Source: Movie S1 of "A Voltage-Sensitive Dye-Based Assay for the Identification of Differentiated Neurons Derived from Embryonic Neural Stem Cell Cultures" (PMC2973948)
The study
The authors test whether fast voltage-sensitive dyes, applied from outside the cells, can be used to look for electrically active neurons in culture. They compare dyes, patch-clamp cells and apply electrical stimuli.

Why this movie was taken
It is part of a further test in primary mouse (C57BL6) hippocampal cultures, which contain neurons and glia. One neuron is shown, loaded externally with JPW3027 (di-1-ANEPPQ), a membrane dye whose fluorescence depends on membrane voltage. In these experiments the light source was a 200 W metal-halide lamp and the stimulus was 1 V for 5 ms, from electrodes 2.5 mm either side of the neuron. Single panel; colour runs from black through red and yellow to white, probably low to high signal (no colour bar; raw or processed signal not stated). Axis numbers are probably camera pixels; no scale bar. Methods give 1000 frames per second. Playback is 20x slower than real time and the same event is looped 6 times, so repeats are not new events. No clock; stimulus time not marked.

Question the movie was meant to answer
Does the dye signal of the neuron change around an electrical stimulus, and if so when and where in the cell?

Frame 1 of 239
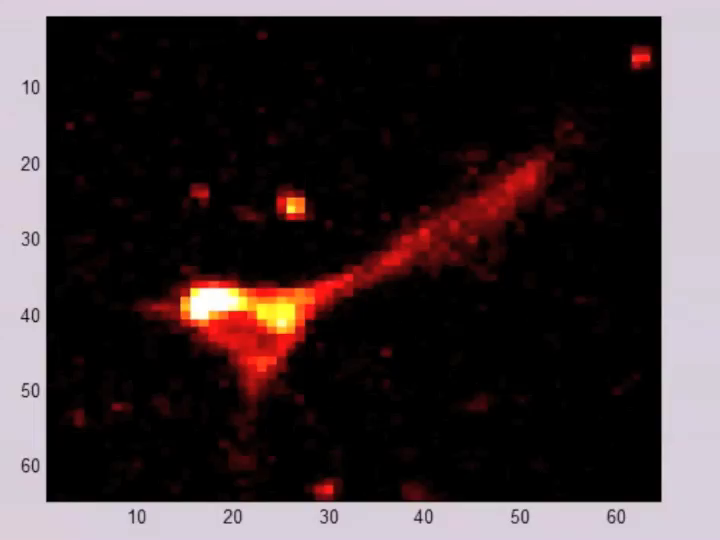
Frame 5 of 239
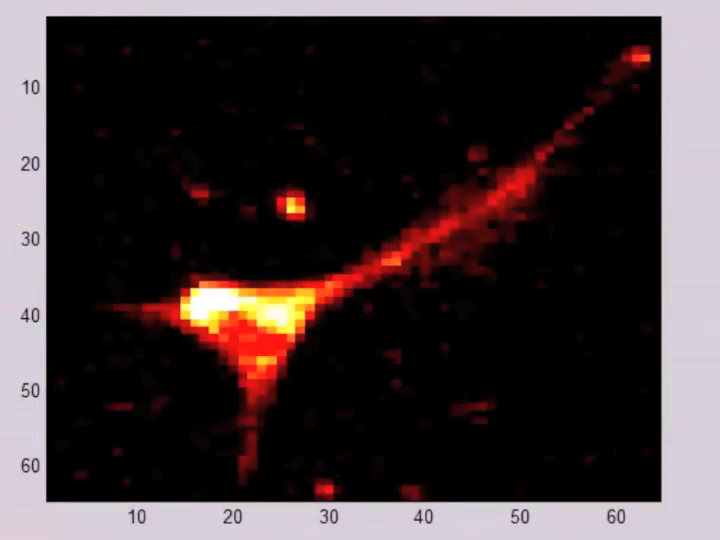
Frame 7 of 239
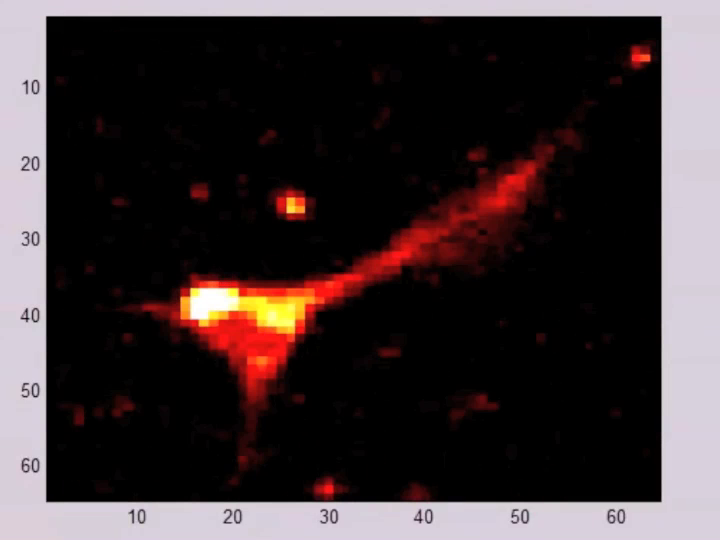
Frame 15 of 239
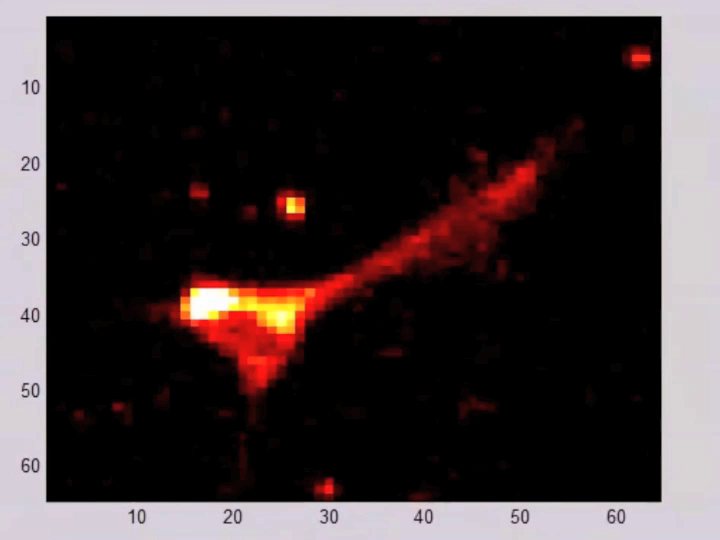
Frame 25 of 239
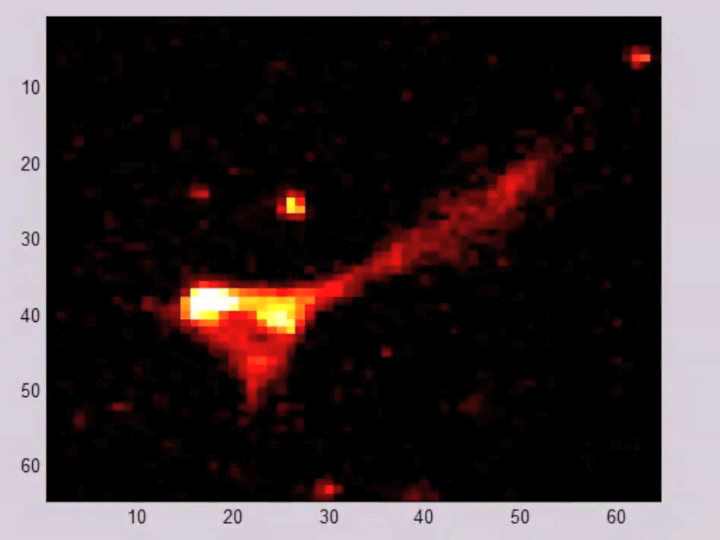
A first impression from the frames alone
One abrupt, cell-wide dye event with a fast rise and slower fall, and no visible ramp. Seen: the JPW3027 signal rises between neighbouring images in the dimmer patch of the cell body, the membrane below it and all neurites. About two thirds of the cell-body rise is gone in the next image, and a small tail follows. Off-cell bright spots barely change. Established knowledge: regenerative sodium current, then sodium channel inactivation and potassium efflux, gives a fast rise and slower fall. Inference: a single action potential fits, but a large fast subthreshold response and the dye's sign at these wavelengths are not excluded. The later events are replays, so this is one observation.

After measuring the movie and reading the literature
One brief electrical response across a stimulated neuron
In the one neuron filmed, the voltage-dye signal jumps within one movie image and fades over the next two, but the paper already plots this event, and it shows a similarly shaped response in a glial cell, so the shape alone does not prove a nerve impulse.

When a nerve cell is shocked, its membrane can charge passively like any cell, or cross threshold and fire. Two things must be said first. The tests that separate these (TTX, a patch recording, graded stimuli) are not reported for this neuron and cannot be run on the movie. And the shape argument offered by the first reader fails: the paper's glial cell, not expected to fire, shows the same fast rise and slower fall (Fig 4B), as does the authors' passive model (Fig 5D).

The event itself is real, in one neuron, once. The dim cell body rises 28 display units in one image (z 12), and all three processes rise with it, the right one most weakly. Four of four bright spots off the cell stay level, pooled debris changes about 2%, and background is ordinary at every distance from the cell. The isolated middle spot neither moves nor blurs. The next image keeps 28-44% of the cell-body rise, and the one after is at rest. No clear ramp precedes it, though at roughly 3 ms per image (inferred) a brief one would be missed. Later events are replays.

Some measurements cut against a simple "cell-wide" description. The flanks of the distal right process do not rise, its proximal axis keeps 82% in the next image, and only 88 of 261 cell pixels individually pass z 2. The top-right spot's centroid shifts 0.3 pixel, probably because the brightened tip enters that window.

The paper already has this. Fig 4A shows the same cell and its single-spike trace, about 2.6% high, with a 1-2 ms rise and a fall of about 6 ms, cited together with this movie. The movie's 33% change is a display effect.

What supports a spike is size and sign: neurons 3.6% (n = 4), glia 0.5 +/- 0.7% (n = 4) at matched spacing, a narrower peak than in the plotted glial cell, and no end of the cell moving the opposite way. These are loose: the glial error exceeds its mean, glia reach 3.1% with another electrode position, glia too give one-signed signals, and the field direction is not given. I put an action potential at about 65% and a passive or subthreshold response at about 25%. The authors' calibration favours depolarisation, under different light.

Nothing substantial remains as new: this is the paper's own demonstration, so it scores low.

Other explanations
1. Large passive or subthreshold charging, no spike (about 25%). For: non-spiking glia show the same shape and up to 3.1%; so does the authors' passive model (Fig 5D). Against: larger mean neuronal response at matched spacing (n = 4 and 4), narrower peak, no opposite-signed end.
2. Lamp flicker, display rescaling or pickup (about 3%). For: metal-halide light is noisier; a first speck count was highest at the peak (70 versus 18-57). Against: with the neurites masked, background is ordinary in 4 of 4 zones and pooled debris is unchanged.
3. Movement or focus shift (about 3%). For: distal right process rises in a line, not its flanks; the top-right spot's centroid moves 0.3 px and looks less peaked, probably because the brightened tip enters that window. Against: the isolated middle spot does not move (0.03 px) or blur, and the cell body only brightens.
4. Reversed dye sign, i.e. hyperpolarisation (about 4%). Against: voltage-clamp calibration is positive for depolarisation, but with different light and filters.

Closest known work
PMC2973948 (source, opened): same cell, same event, Fig 4A, at 1 kHz and in true dF/F0. Nothing substantial is left as new; only the per-process measurements here are not plotted there.
PMC3596405 (opened at passages): voltage dye in isolated neurons, cell body and neurites; that dye is too slow for single spikes, and the paper notes ANEP dyes have been used for single action potentials.
PMC4980679 (opened at passages): cultured cortical neurons stimulated on electrode arrays with patch and optical imaging; it warns that stimulation artefacts hide whether a nearby neuron fired. Differs in recording electrically.
The source says others used intracellular JPW3027 for spike initiation in layer 5 neurons; that paper was not found.

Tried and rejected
Global brightening: rejected by 4 of 4 debris spots, pooled debris and 4 of 4 background zones. One end dimming: not seen. Spread along processes: not resolvable, all regions peak in the same image. Independent repeats: rejected, loops are the same images. Display percentages as dF/F0: rejected, +33% in the movie against about 2.6% in Fig 4A. My first z values were too low because the baseline window included a replayed peak; redone in a check. The speck excess of a check disappeared once neurites were masked. A check gave no output; a check ended with an error after the values used here were printed.

